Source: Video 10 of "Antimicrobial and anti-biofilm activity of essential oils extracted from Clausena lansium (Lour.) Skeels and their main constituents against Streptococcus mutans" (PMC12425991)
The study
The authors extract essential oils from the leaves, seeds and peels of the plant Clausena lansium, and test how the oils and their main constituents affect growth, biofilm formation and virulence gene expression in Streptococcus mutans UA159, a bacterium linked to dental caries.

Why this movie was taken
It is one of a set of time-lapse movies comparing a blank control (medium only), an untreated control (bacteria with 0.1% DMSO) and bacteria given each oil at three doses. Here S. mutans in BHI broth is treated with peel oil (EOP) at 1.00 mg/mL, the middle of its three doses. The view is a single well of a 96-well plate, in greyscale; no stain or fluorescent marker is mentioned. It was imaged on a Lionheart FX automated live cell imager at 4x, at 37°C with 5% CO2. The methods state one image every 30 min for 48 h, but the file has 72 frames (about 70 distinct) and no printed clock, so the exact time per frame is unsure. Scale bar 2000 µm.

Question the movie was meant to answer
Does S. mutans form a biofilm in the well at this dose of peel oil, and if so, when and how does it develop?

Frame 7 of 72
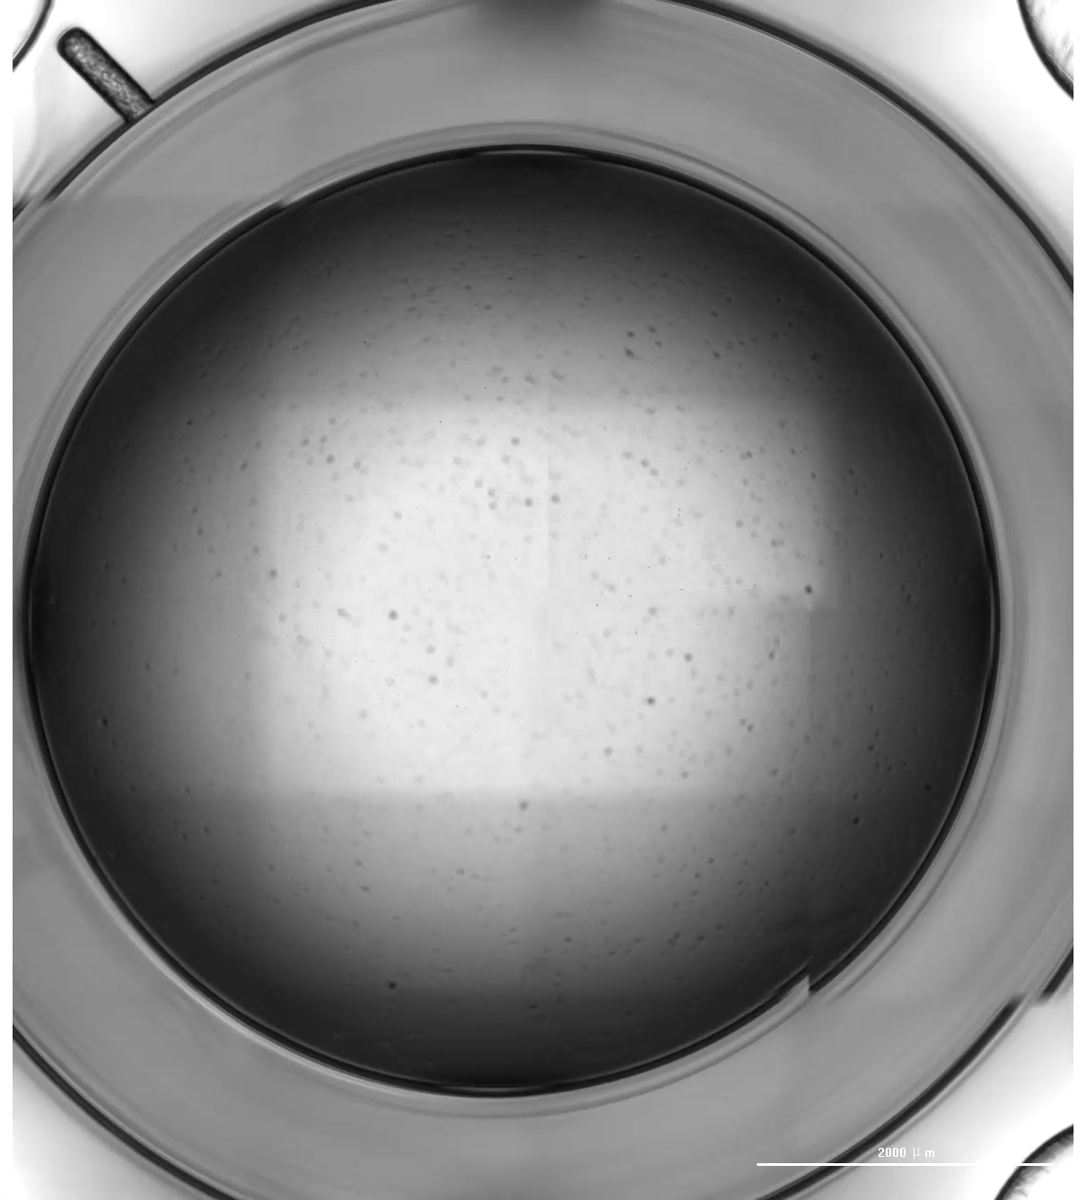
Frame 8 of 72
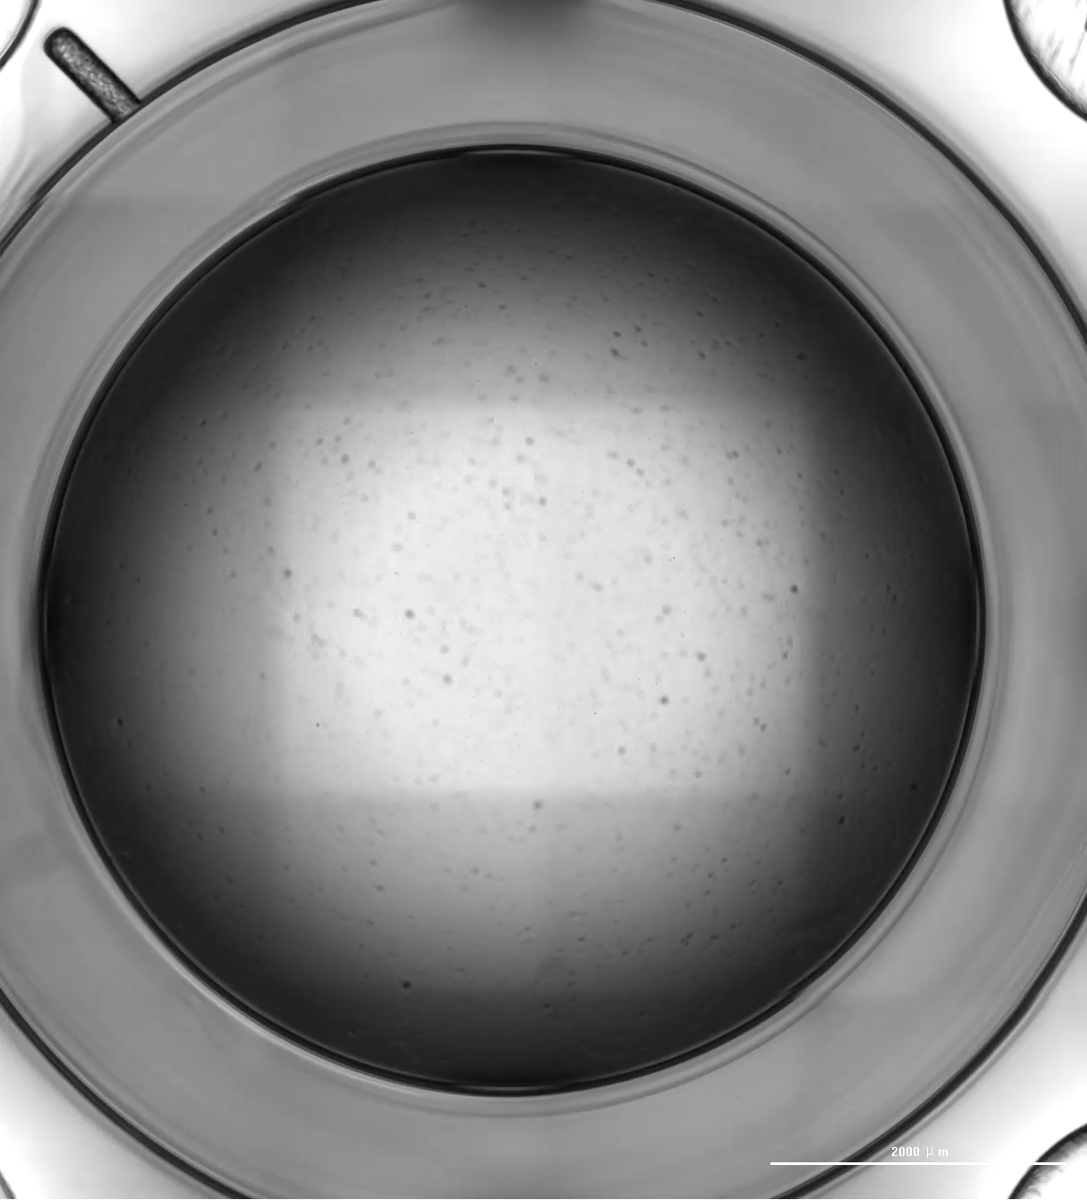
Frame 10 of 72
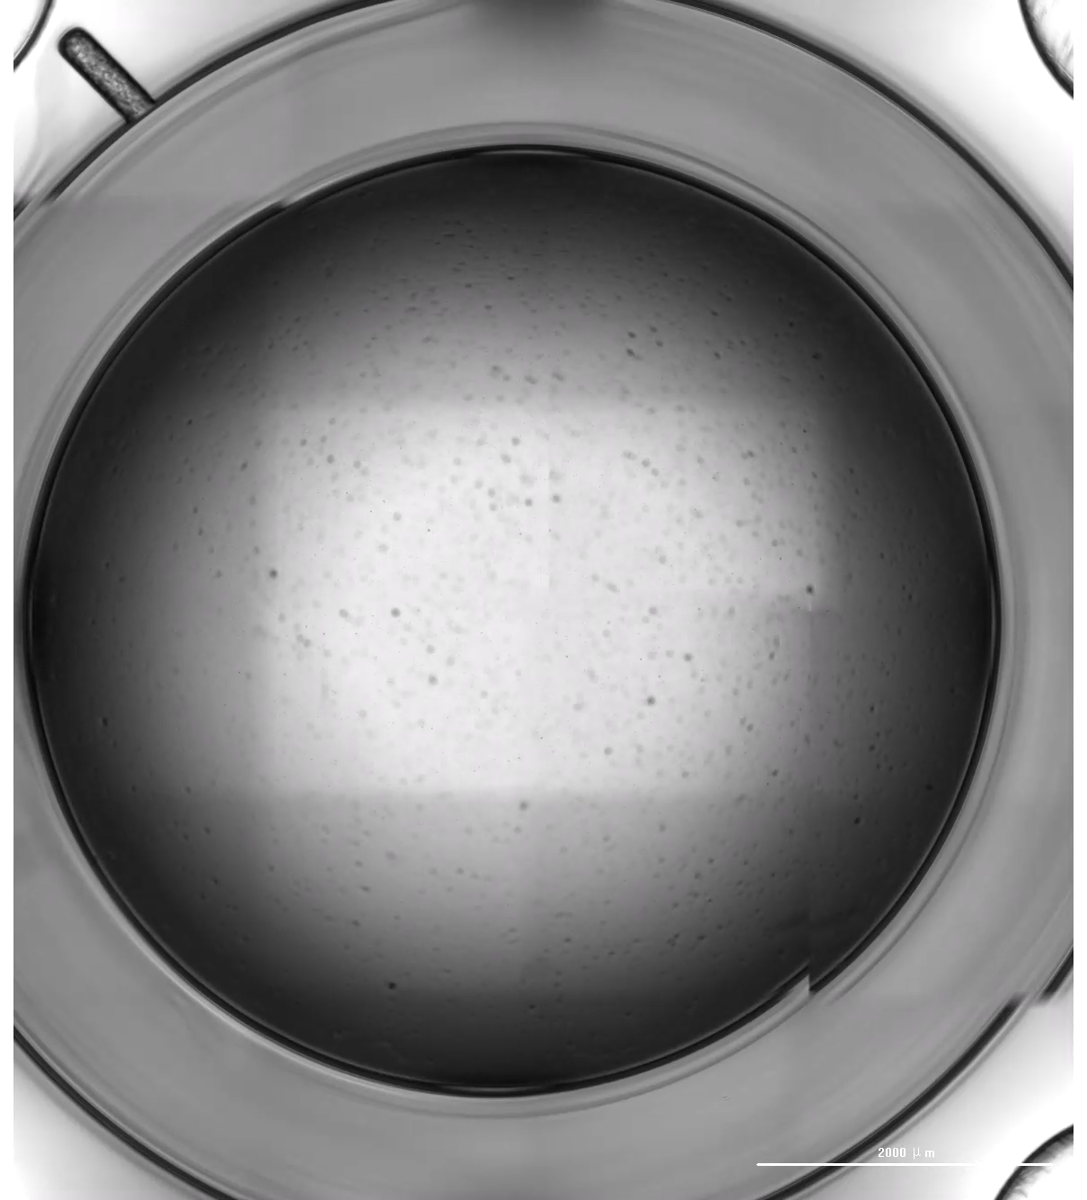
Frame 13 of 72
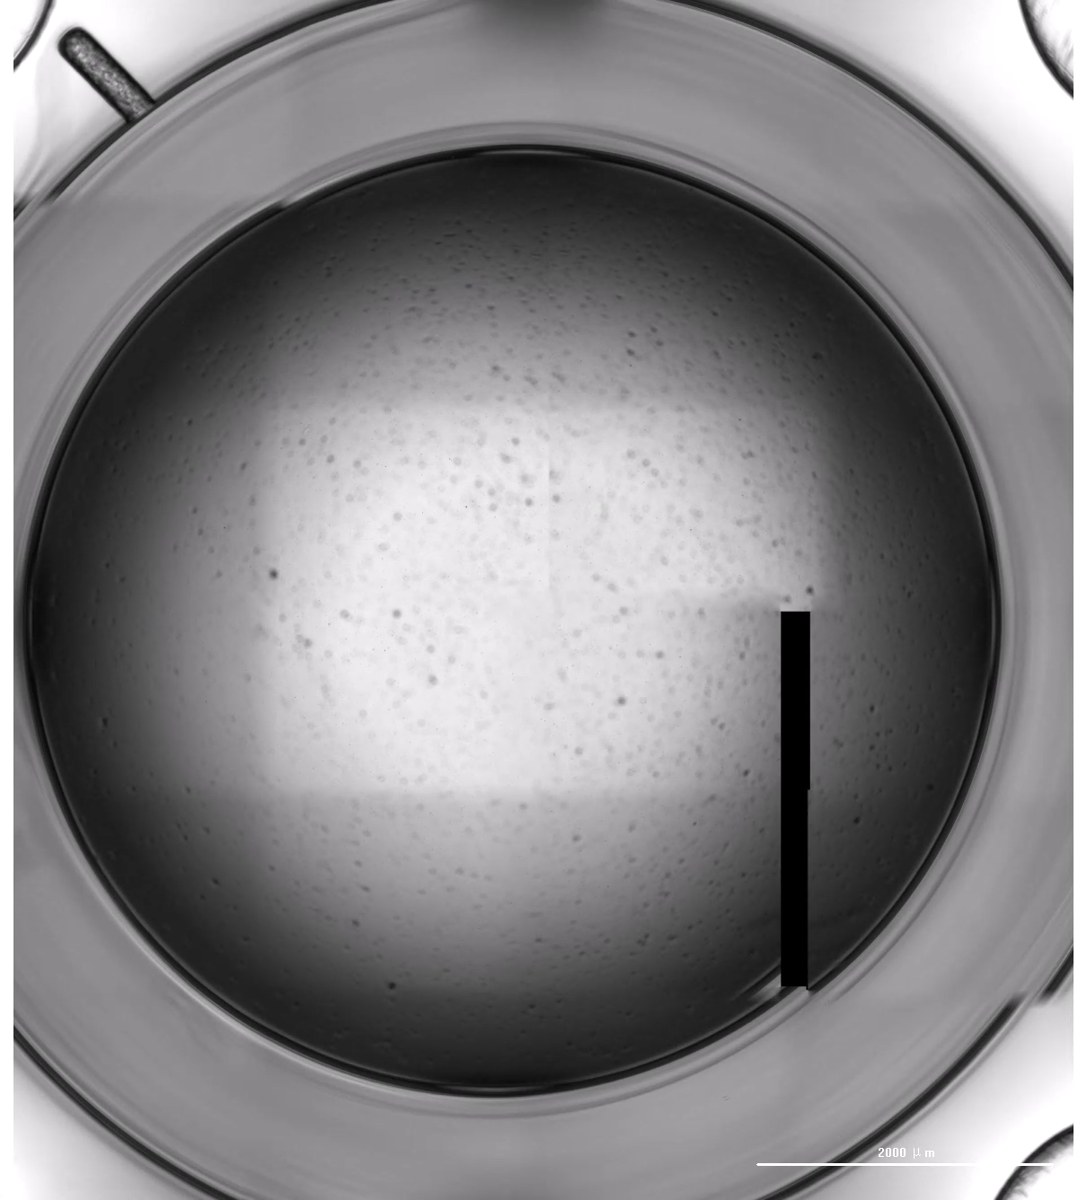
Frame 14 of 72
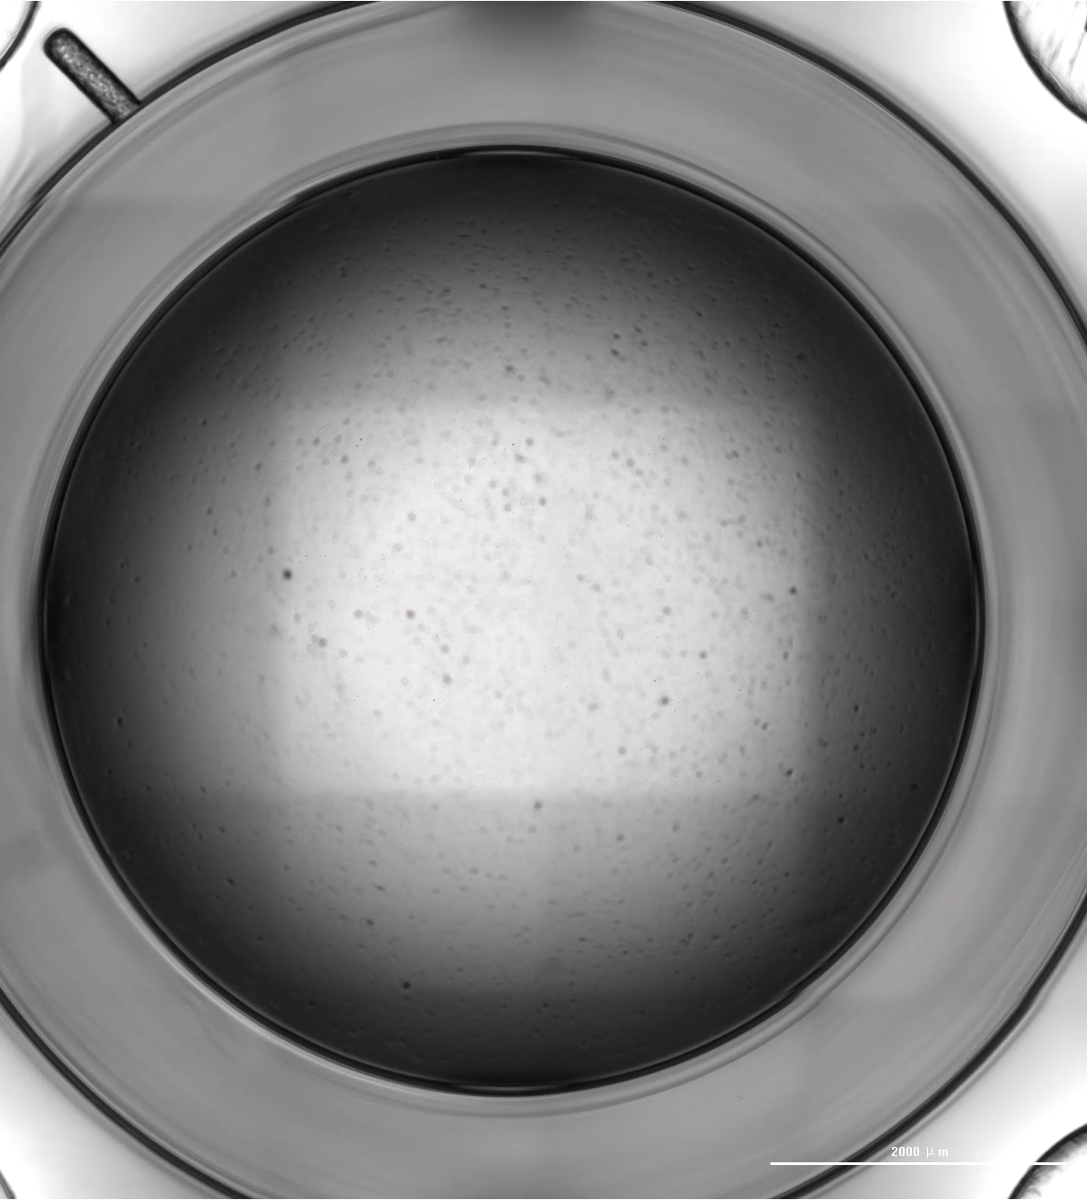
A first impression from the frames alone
Early founders stay compact and slow; late founders spread fast and become the largest colonies. Seen: the body already growing by frame 13 darkens early, stays compact and ends near 440 µm. Two patches barely visible before about frame 34-40 start broad and pale, then reach about 790-950 µm. If all were one clone released from one inhibitor, the first to grow should lead. Inference: there may be two founder states, such as oil-tolerant slow growers against cells that lag and then grow at nearly normal rate, or thick against flat colony architectures. A contaminant could also explain one class.

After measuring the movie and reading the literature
Early slow bacterial clumps overtaken by later ones
In one well dosed with plant oil, the first bacterial clump to darken grew about two and a half times more slowly than three clumps that appeared much later and four clumps overtook it, but other early clumps sped up to different degrees, so early and late starters are not shown to be two fixed types.

What cannot be tested comes first: these movies do not give clump height, identity, heritability or oil level, so the proposed founder states are neither shown nor excluded.

What is seen: at the middle dose of peel oil, a few founders build clumps on a mostly clear floor. The first reader noticed that the earliest obvious clump ended smaller than two that became visible much later. That is true. I tracked 52 clumps after removing stitching jumps. The early body passes threshold at frame 14; the two giants pass it at frames 33 and 37 and end about four and three times larger in area. Over matching late frames its integrated darkness rises about 0.11 per frame, against 0.24-0.28 in three of three late clumps compared. One of these lies on bright floor, so wall shading does not explain the gap. Four tracked clumps ended larger than the early body; a fifth large wall clump lay outside my mask.

The broader reading does not hold. Among all 52, earlier onset goes with larger size (rho -0.84), partly as expected from longer growth. Of six early compact bodies, two reached the rates of similarly sized late clumps, one was borderline and three stayed slow. The clearest switcher idles for some twenty frames, then grows fast and finishes third. Darkness at equal area overlaps between early and late clumps.

The leaf-oil well (Video 5) has four comparable early clumps: one reached the fast rate and three sped up partly. Yet other early clumps there became the largest. In peel oil at half dose the three earliest are the three largest; in seed oil all nine start late. The blank shows nothing similar, and the untreated well goes opaque.

I favour, at about even odds, founder-to-founder variation in when fast growth begins, some founders first making a slow compact clump. Only three of ten early clumps switched clearly, and two, including the named one, never did. Stable slow variants, skin-limited growth and a second founder breaking out of an old clump all remain open; a contaminant is unlikely but untested.

The paper describes only dose-dependent slowing; its Figure 2 shows this well without comment on single clumps. Unequal S. mutans colonizers (PMC7070081), lag-set colony size (PMC6172231) and drug-dependent lag and rate (PMC11846870) are published. What remains is a modest new case. Regrowing picked clumps with and without oil would decide.

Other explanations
1. Two stable founder types (tolerant slow variants against lagging near-normal cells), about 20%. For: 2.3-2.6-fold rate gap at the same frames; 3 of 6 early clumps remained slow; similar bodies in Video 5. Against: 3 of 10 early clumps changed fully and 5 of 10 partly; rates and darkness are graded. Needed test: pick and regrow with and without oil; cannot be run.
2. Geometry or mass transfer: a thick clump grows only at its skin, about 20%. For: the early body is dark for its area (mean OD 0.36 at 245 px against 0.17-0.27 in most late clumps) and its mean radius speed (1.0 px/frame) is close to several medium clumps. Against: id 8 was as dark (0.38 at 259 px) and grew fast; id 9 was slow at about 100 px. Needed test: confocal height; cannot be run.
3. Contaminant, about 5%. For: no staining or sequencing. Against: similar early clumps in another well, none seen in the blank.
4. Optical artefact (wall shading, tile seam beside the early body, focus, OD saturation), under 5% as a full explanation; it explains part of the dark/pale contrast. Against: bright-floor id 21 also outgrew the early body.
5. Position: distance from centre did not predict radius speed (rho -0.05, n=25) but weakly predicted relative rate (rho 0.41, p 0.04), so a small local effect remains possible.

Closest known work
Nearest opened: PMC7070081 (passages). S. mutans colonizers tracked individually; only a subset cluster and grow while others stay static, then merge. Same: unequal founders in this species. Different: sucrose, flow, no inhibitor, hours rather than days; no early-slow clump overtaken by later ones in the passages read.
PMC6172231 (opened, passages): S. aureus; small colonies after stress are late-appearing and grow at similar rates; stable mutants grow slowly. Same: onset sets size, as in our main cohort. Different: not early-but-slow.
PMC11846870 (opened, passages): Enterobacter; under ceftazidime, early colonies carry more gene copies and grow faster. Same: variable lag and rate under drug. Opposite in sign to the early slow body.
Seen as abstracts only: PMC7528005 (colony lag tracking), PMC10606796 (S. mutans persisters), PMC7766725 (essential-oil vapours affect microplate assays).
Left as new: only the crossing itself under an essential oil, in one body here plus similar small early clumps in one other well.

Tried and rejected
- Stitch jumps as cause: frames dropped or aligned. Near-duplicate frames 35/36 and 66/67 are too few to matter.
- Threshold dependence: 0.08-0.3 tested; the gap persists, but id 15's onset moves.
- An apparent rate of 0.30 for the central clump in a check is inflated, because its box merges with a neighbour by f54; the tracked value for id 21 (about 0.25) is used instead.
- The idea that early clumps generally switch: rejected as general (3 of 10 clear).
- Two classes by darkness: rejected, values overlap.
- Blank count: a check was spoiled by shading drift; the local-background count gave 2-3 objects, apparently mainly the well rim, against 2 rising to 66 in the main movie; blank clean by eye.
- Video 5 values after merging (e21 f62; L43 and L41 from f58) not used.
- OD underestimates dense clumps near the dark floor.
- The groups of six and four early clumps were picked after seeing the data.

